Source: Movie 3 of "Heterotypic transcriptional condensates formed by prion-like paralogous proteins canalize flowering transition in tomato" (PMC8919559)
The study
The authors examine a group of related tomato transcription factors of the ALOG family (TMF and its paralogs, called TFAMs) that act in the shoot meristem. They combine mutants with tests of how the proteins behave in cells and as purified material.

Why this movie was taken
It is part of the in vitro description of three TFAM proteins, each filmed separately; this one is TFAM3. There are no cells in the field. GFP-tagged TFAM3 was made in E. coli, purified and diluted into a low-salt Tris buffer (pH 7.4); the matching figure gives 15 µM protein and 25 mM NaCl. Green is GFP fluorescence, so it shows where the TFAM3 fusion protein is concentrated; black is the surrounding solution. Single-panel confocal time-lapse, 400 frames. The frame interval and total duration are not stated, and no clock is printed. Scale bar 10 µm.

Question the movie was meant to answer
How do the GFP-TFAM3 bodies behave over time in solution, in shape, size and number, and with respect to their neighbours?

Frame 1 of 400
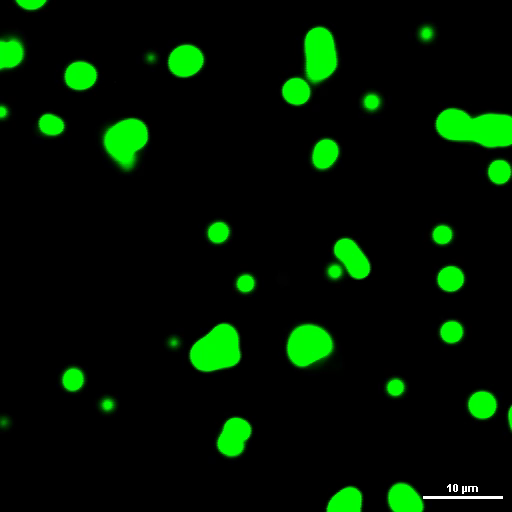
Purified GFP-TFAM3 has already separated from the buffer into dense, protein-rich bodies, roughly 1 to 6 µm across, with GFP signal far stronger inside them than in the surrounding solution. In the meristem, ALOG proteins such as TMF help set when shoots flower, and earlier work showed that TMF forms condensates through disordered, multivalent regions. TFAM3 probably assembles through similar weak contacts, and 25 mM NaCl would leave charge-based ones largely unscreened. With no cells, chromatin or ATP here, any change must come from the protein's own interactions, diffusion, surface tension and settling.

The movie tests whether these bodies behave as liquids. Liquid droplets that touch should join and round up to reduce their surface; solid aggregates would stick and keep their outlines.

The population is mixed at the start. Many isolated bodies are round, as surface tension would make them. Others are two-lobed with a waist, rod-like or three-cornered with smooth edges, suggesting droplets caught partway through fusion. A single frame cannot exclude slow, gel-like bodies or pinning to the glass. Close neighbours, such as the small body beside the rod, offer possible encounters to watch. The signal looks saturated, so internal structure cannot be judged, and the faint, blurred spots are probably droplets outside the focal plane.

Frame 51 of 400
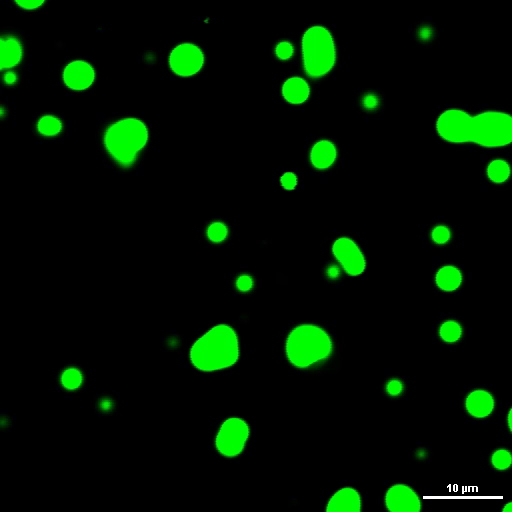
TFAM3 bodies are relaxing slowly, as a viscous liquid does when surface tension pulls it toward a smaller surface. The isolated two-lobed body has nearly lost its waist, the rod has become shorter and thicker, and the tall body has drawn in its tapered lower end. Several slightly oval droplets are also rounder. This supports the earlier reading that these were unfinished fusions. The largest bodies change less, as expected if relaxation time grows with size, although the persistent flat side on one could reflect pinning to the glass.

The number in focus rises because droplets arrive, not because bodies divide. Newcomers appear beside the tall body, near the left margin and at the lower right, shift position, then stay put, probably having settled onto the glass. Another has just appeared in the upper middle, its jagged edge probably due to movement during scanning. Close neighbours, including the droplet beside the rod, remain separate, so proximity alone has not caused fusion.

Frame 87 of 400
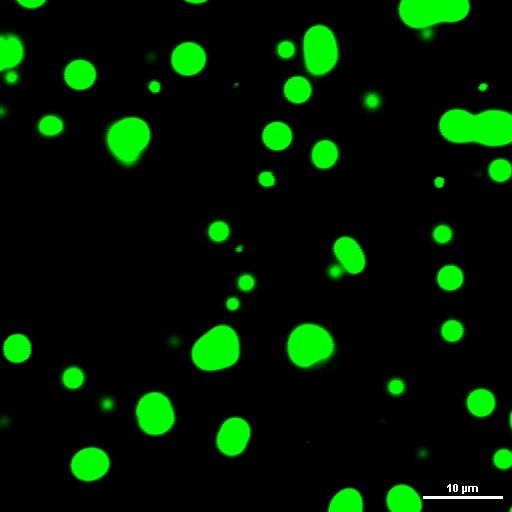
TFAM3 droplets keep raining into the focal plane, and they arrive fully grown. A faint blur near the left margin is followed by a sharp, round droplet in the same place, which is what settling looks like and unlike a body nucleating and growing there. The upper-middle newcomer goes from blur to full size within a few frames, then stays put, while two large ovals arrive at the lower left.

The small body seen earlier in the upper middle still wanders, and it gives the first test of contact. It rests against an older oval droplet for a few frames, leaves, comes up against the newcomer and leaves that too, keeping its own outline. Meeting another droplet is therefore not enough to fuse with it.

A large two-lobed body also arrives at the top edge with its lobes already joined. Its fusion probably began in suspension, before it reached the glass.

Settled bodies continue to round: the lower-middle body has lost its waist and the rod is shorter and plumper. The larger pair at the right margin still has a neck, but the neck is filling, from about 3.1 to 3.4 µm thick, so this fusion is advancing slowly. No new fusion or division is visible.

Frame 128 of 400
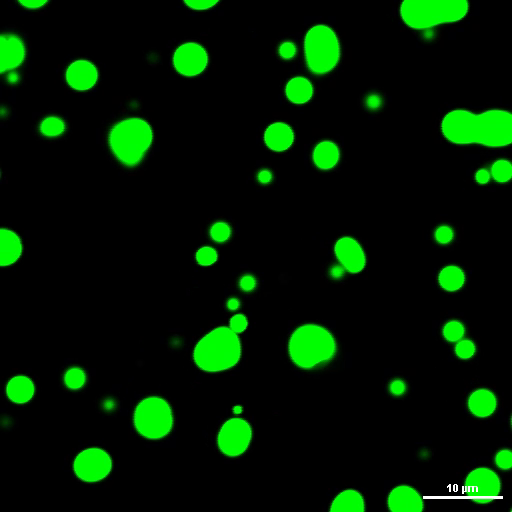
TFAM3 droplets are now crowding into contact, and touching still does not make them fuse promptly. One newcomer on the right first appears near a larger droplet, moves several micrometres to a smaller neighbour, then stays against it with both outlines round and no widening neck. Another parks just beside a droplet at the right margin. A thin film of buffer may still separate each pair, like-charged surfaces could repel at 25 mM salt, or glass adhesion may hold them apart; this movie cannot separate these.

Reaching the focal plane is not the same as attaching. The round droplet at the lower left shifts about 5 µm before stopping, while the smallest bodies wander in and out, as Brownian motion predicts. One visits the large lower-left oval and leaves unmerged.

Bodies that were already joined behave differently and keep relaxing slowly. The top-edge pair shortens by about 0.4 µm, the rod and the old two-lobed body are rounder, and the right-margin pair's neck thickens by a few percent. Several droplets have only just arrived, including one touching the three-cornered lower-middle droplet, which is a new contact to watch.

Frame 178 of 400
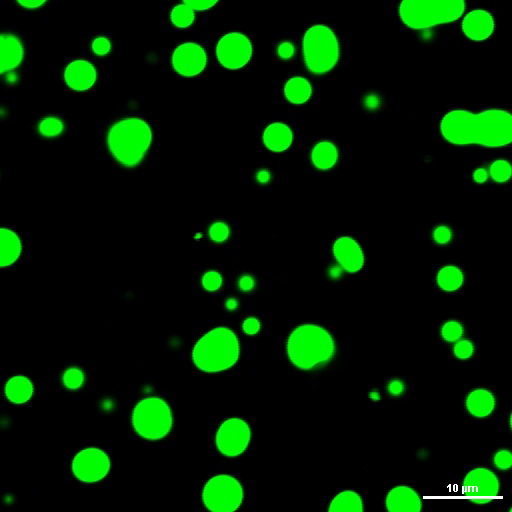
Touching TFAM3 droplets can come apart again. The newcomer that had touched the three-cornered lower-middle droplet separates within a frame, jostles against a small neighbour, comes close to the large droplet once more and then stops about 1.2 µm clear of it. Both bodies stay intact, so that contact was never a fusion. A freshly arrived neighbour above it also shifts about 3 µm before stopping. Thermal motion was probably enough to separate the pair before the buffer film between them drained; charge repulsion or a stiff, aged surface could also contribute.

Settling continues to supply large, round droplets. Two arrive along the top edge, against or nearly against older bodies, and another appears at the bottom without any local growth leading up to it. The smallest bodies still roam: one approaches a droplet at the lower right without merging. Another seems to linger, out of focus, beside the large lower-left droplet.

Joined bodies are still relaxing, but more slowly. The top-edge pair shortens from about 8.5 to 8.1 µm, the old two-lobed body becomes rounder, and the right-margin pair's neck thickens by only about 0.1 µm. This slowing could mean that each shape is nearing its end point, that the droplets are gelling, or that the glass pins them.

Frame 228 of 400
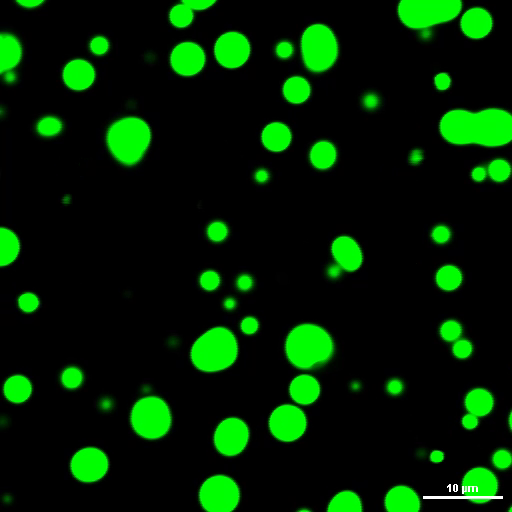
TFAM3 droplets are now lining up beside one another without fusing. A newcomer about 4 µm wide lands just below the large flat-sided droplet in the lower middle, wobbles by about 2 µm and then parks. A larger one later settles below it. All three keep round outlines, and dark gaps of roughly half a micrometre remain between them in this optical section, so they make a chain of close neighbours rather than a joined body; whether they touch above or below this plane cannot be told. At the lower right, a small roaming droplet parks by a larger neighbour, then shifts closer until they do touch. That bridge is about 0.9 µm wide and does not widen, whereas a liquid fusion should quickly thicken it.

Older touching pairs persist too, so the barrier to fusion seems general: surface charge, slow film drainage or stiffened surfaces all remain possible.

Small bodies can also stop wandering. One that roams through the lower right comes to rest and grows blurrier, probably because it has reached the glass below a focal plane that cuts through the larger droplets. Many of the faint, stationary spots may therefore be small attached droplets.

The right-margin pair still relaxes, but only barely, and its waist remains. I see no new fusion or division.

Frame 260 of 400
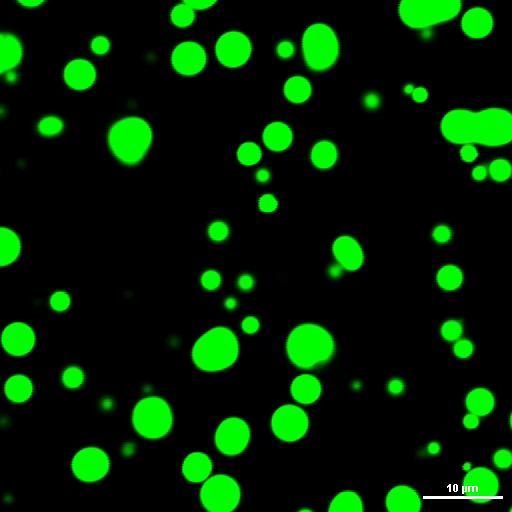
TFAM3 droplets are still mobile enough to find neighbours, but contact keeps ending in adhesion, lodging or escape rather than fusion. A small body wanders down to the waisted pair at the right margin and touches its underside by about mid-interval. It then moves to and fro along that surface, touching, coming clear, slipping briefly out of focus and touching again, always round and unmerged, so the contact is weak. A roamer above it drifts about 3 µm and stops against an even smaller body; the two then hold the same arrangement, probably pinned to the glass.

Settling continues. At the left, a blur beside an older droplet becomes a sharp body about 4 µm wide, first slightly oval, then round and parked about 2 µm away. A newcomer at the bottom comes into focus beside a large droplet and ends against it, and two more appear in the centre. A left-side droplet shifts about 4 µm before stopping.

The old pair's waist is essentially unchanged, and the other joined bodies are close to final, still unround shapes. Interfaces that resist merging and the slow, incomplete relaxation of joined bodies could both reflect stiffening, although charge repulsion and glass adhesion remain alternatives.

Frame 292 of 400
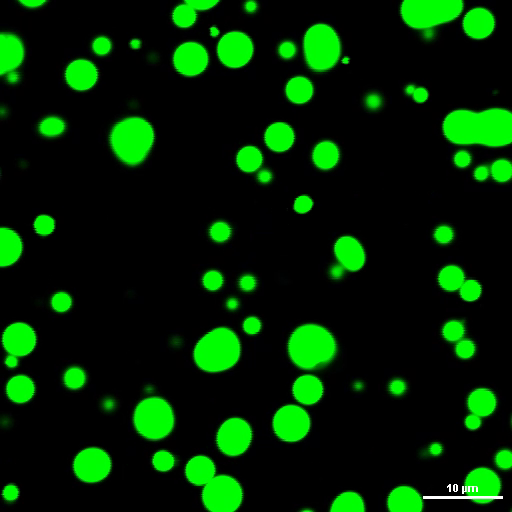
TFAM3 contacts remain weak and reversible. The small body on the waisted pair's underside comes away early, brushes the small touching pair below and then stops just clear of both, probably on the glass. A small roamer briefly slots between two upper-left droplets and leaves, while a fresh arrival at the right draws up against a larger droplet and keeps its own outline. By contrast, the two droplets that met at the bottom stay together, yet the bridge between them, about 1.4 µm wide, does not widen. They adhere without flowing into one another.

Settling and wandering continue. A blur below the large lower-left droplet has come into focus as a sharp droplet about 2.7 µm wide, which roams, touches that droplet at least twice and leaves unmerged. Another appears at the left and shifts over 4 µm.

In the centre, a newcomer finishes settling: it sharpens to full width and moves to its resting place beside an older droplet. A roamer nearby drops out of focus for about two frames and returns at a similar size, so nothing was absorbed and this is not a fusion. The old pair's waist persists, so slow relaxation or pinning still holds.

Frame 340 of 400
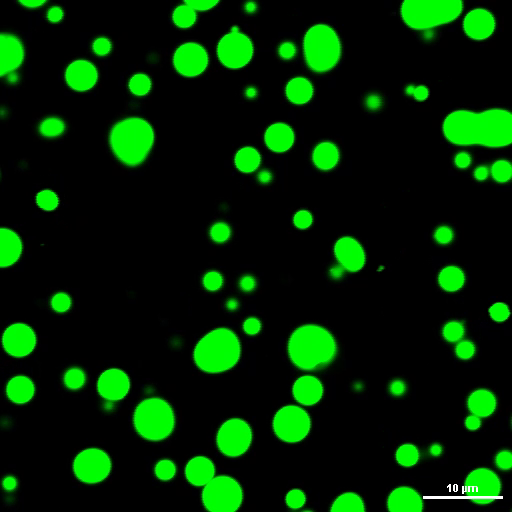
TFAM3 droplet contact remains reversible. The droplet that had drawn up against a larger neighbour at the right leaves it, wanders past the touching pair below, briefly leaves focus there, and ends about 4.5 µm from where it began. It keeps its size, so neither partner gave up visible material. The small body below a lower-left droplet also departs.

Lodging still occurs. A small body, probably the roamer seen near the top, settles against a large upper-left droplet and stays there as a distinct bump for most of the interval. Full-sized droplets also keep arriving: one about 4 µm wide at the lower left, others near the top and bottom, and a lower-right newcomer that drifts toward a smaller neighbour.

Settled droplets neither swell nor shrink noticeably, even with large and small ones side by side. Ripening, in which protein passes through solution from small droplets to large, is therefore too slow to see here. The old pair's waist persists, and I see no clear fusion.

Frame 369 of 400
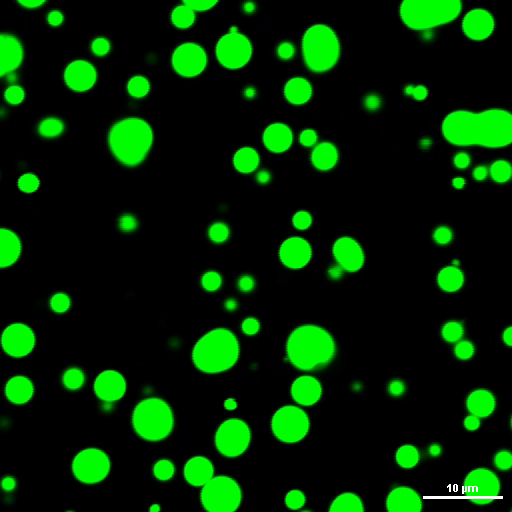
TFAM3 droplets can travel along a neighbour's surface and leave without merging. In the centre, a roamer about 2 µm wide comes up against a larger droplet, moves partway round its rim, then crosses to the next one, with all these bodies keeping round outlines and similar sizes. Its contact looks weak and slippery, perhaps because charge or an undrained buffer film keeps the protein phases apart. A smaller roamer similarly visits a lower-middle droplet and moves off.

Free bodies still diffuse: the left-side wanderer drifts back and forth rather than in one direction, as Brownian motion predicts. Settling continues too. Near the central oval, a blur sharpens into a droplet about 4 µm wide and stays in place; another parks at the upper left, and a new blur at mid-left may be descending.

By contrast, the bump on the upper-left droplet, the touching pairs, the chain of close neighbours and the old pair's waist all persist. The bridges between touching pairs have not widened. Some contacts therefore last much longer than others, probably where both bodies stick to glass. I see no clear fusion or division.

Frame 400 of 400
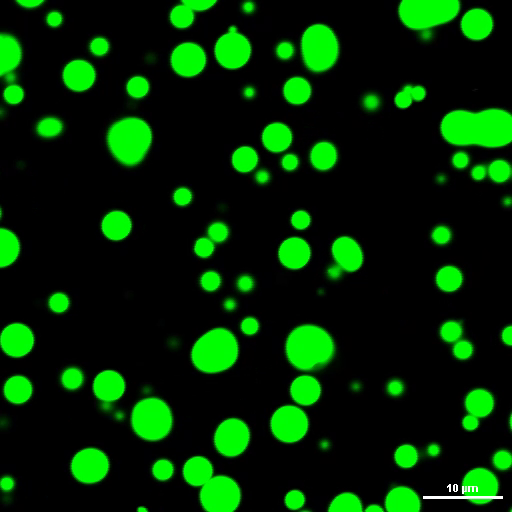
TFAM3 droplets end the movie as they have behaved throughout: they settle, jostle and touch, with no new fusion. The mid-left blur was indeed descending. It sharpens into a droplet nearly 4 µm wide, shifts for a while and then stops, probably anchored to the glass. A smaller newcomer above it also stops.

Contacts still form and break. The central roamer leaves its neighbours and parks just clear of them. At the right, a newcomer a little over 2 µm wide reaches the small touching pair, touches and leaves it several times, moves around it and ends as the third member of a cluster, still round. Another has only just arrived against a droplet left of centre, too late to judge.

Bodies that were already joined rounded smoothly, as a viscous liquid would, but they have stopped at unround shapes, and the old pair still has a waist. Contacts made during the movie never developed a widening neck. In the companion bleaching movie of the same protein, bleached spots barely refill, so TFAM3 mixes little inside its droplets. That favours a very viscous or partly gelled interior, although charge repulsion and glass pinning may also hold bodies apart; higher-salt tests and a passivated surface could help separate them.

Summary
Purified GFP-TFAM3 separates from low-salt buffer into dense, protein-rich droplets, so the protein needs no cell, DNA or ATP to condense. Weak multivalent contacts probably hold them together. At frame 1, two-lobed, rod-like and tapered bodies look like fusions begun before filming, and the movie shows these fusions relaxing. The isolated two-lobed body goes from a length-to-width ratio of 1.46 to about 1.12, the rod from 2.2 to about 1.4, and the right-margin pair's neck thickens from about 2.8 to 3.7 µm. Relaxation is fastest at first, slows, and has almost stopped by about frame 260, leaving ovals, a pear shape and a pair that still has a waist. The top-edge pair, which arrives already joined at about frame 59, shortens from 9.0 to 7.6 µm by about frame 290 and then holds.

Full-sized droplets settle into the focal plane throughout, more than doubling the number in view, from about 34 to 79 outlined bodies. Small ones diffuse; many larger ones stop, probably on the glass. Touching pairs, a chain of close neighbours (frame 228) and a cluster (frame 400) form, and some contacts break, without fusion. Frame numbers are the only times available.

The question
Behaviour is clear: droplets are mostly round, and irregular ones partly round up, mainly before frame 260. The number in focus rises through settling, with no division seen. Already joined droplets continue fusing, but I found no fusion between droplets that met during the movie. Bridges in new touching pairs stay the same width (about 1.5 µm at the top from frame 152, 0.9 µm at the lower right from frame 212 and 1.4 µm at the bottom from frame 262), while the old pair's neck grew over the movie by the same measure. The chain below the flat-sided droplet keeps gaps of roughly half a micrometre in the section shown.

The material state is only partly settled. Smooth rounding suggests a viscous liquid. In the companion bleaching movie of TFAM3, bleached spots regain less than a tenth of their earlier displayed signal, so internal mixing is slow and a gelled or very viscous interior is favoured. Charge repulsion and pinning to glass could add to it. Without a frame interval, no rates per second can be given.

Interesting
1. Relaxation is broadly slower in larger or more elongated bodies: decay constants are about 40 to 55 frames for modest ovals 3 to 4 µm wide and 85 to 120 frames for the joined bodies. In other condensates, fusion time rises in proportion to radius (PMC8514506). The small oval near the left margin is an exception, staying oval from frame 1 to 400, which suggests pinning or a stiff body (moderately sure; it blurs over time). So do the unround end points. Passivated glass and z-stacks would test this.

2. Fusion may have an early window. Joined shapes are common at frame 1, whereas most later arrivals are round and stay separate. Droplets may age and lose the ability to fuse; in simulations, long-lived bonds between molecules arrest merging (PMC11788481). Alternatively, they may meet less forcefully once settled (low confidence). Mixing fresh and aged droplets in two dyes, pushing pairs together with optical tweezers and varying salt would separate these.

3. Small droplets persist beside large ones without clear ripening. Up to about frame 180 small droplets look slightly smaller and large ones slightly wider, but the small ones also blur, so a slight focus shift is more likely than transfer of protein. After that, widths of settled droplets mostly hold to within a few percent. Little TFAM3 may dissolve back into the buffer, or exchange may be slow (fairly sure of the later stability, unsure of the cause). Measuring dilute-phase concentration, diluting the sample and tracking dye exchange would help.

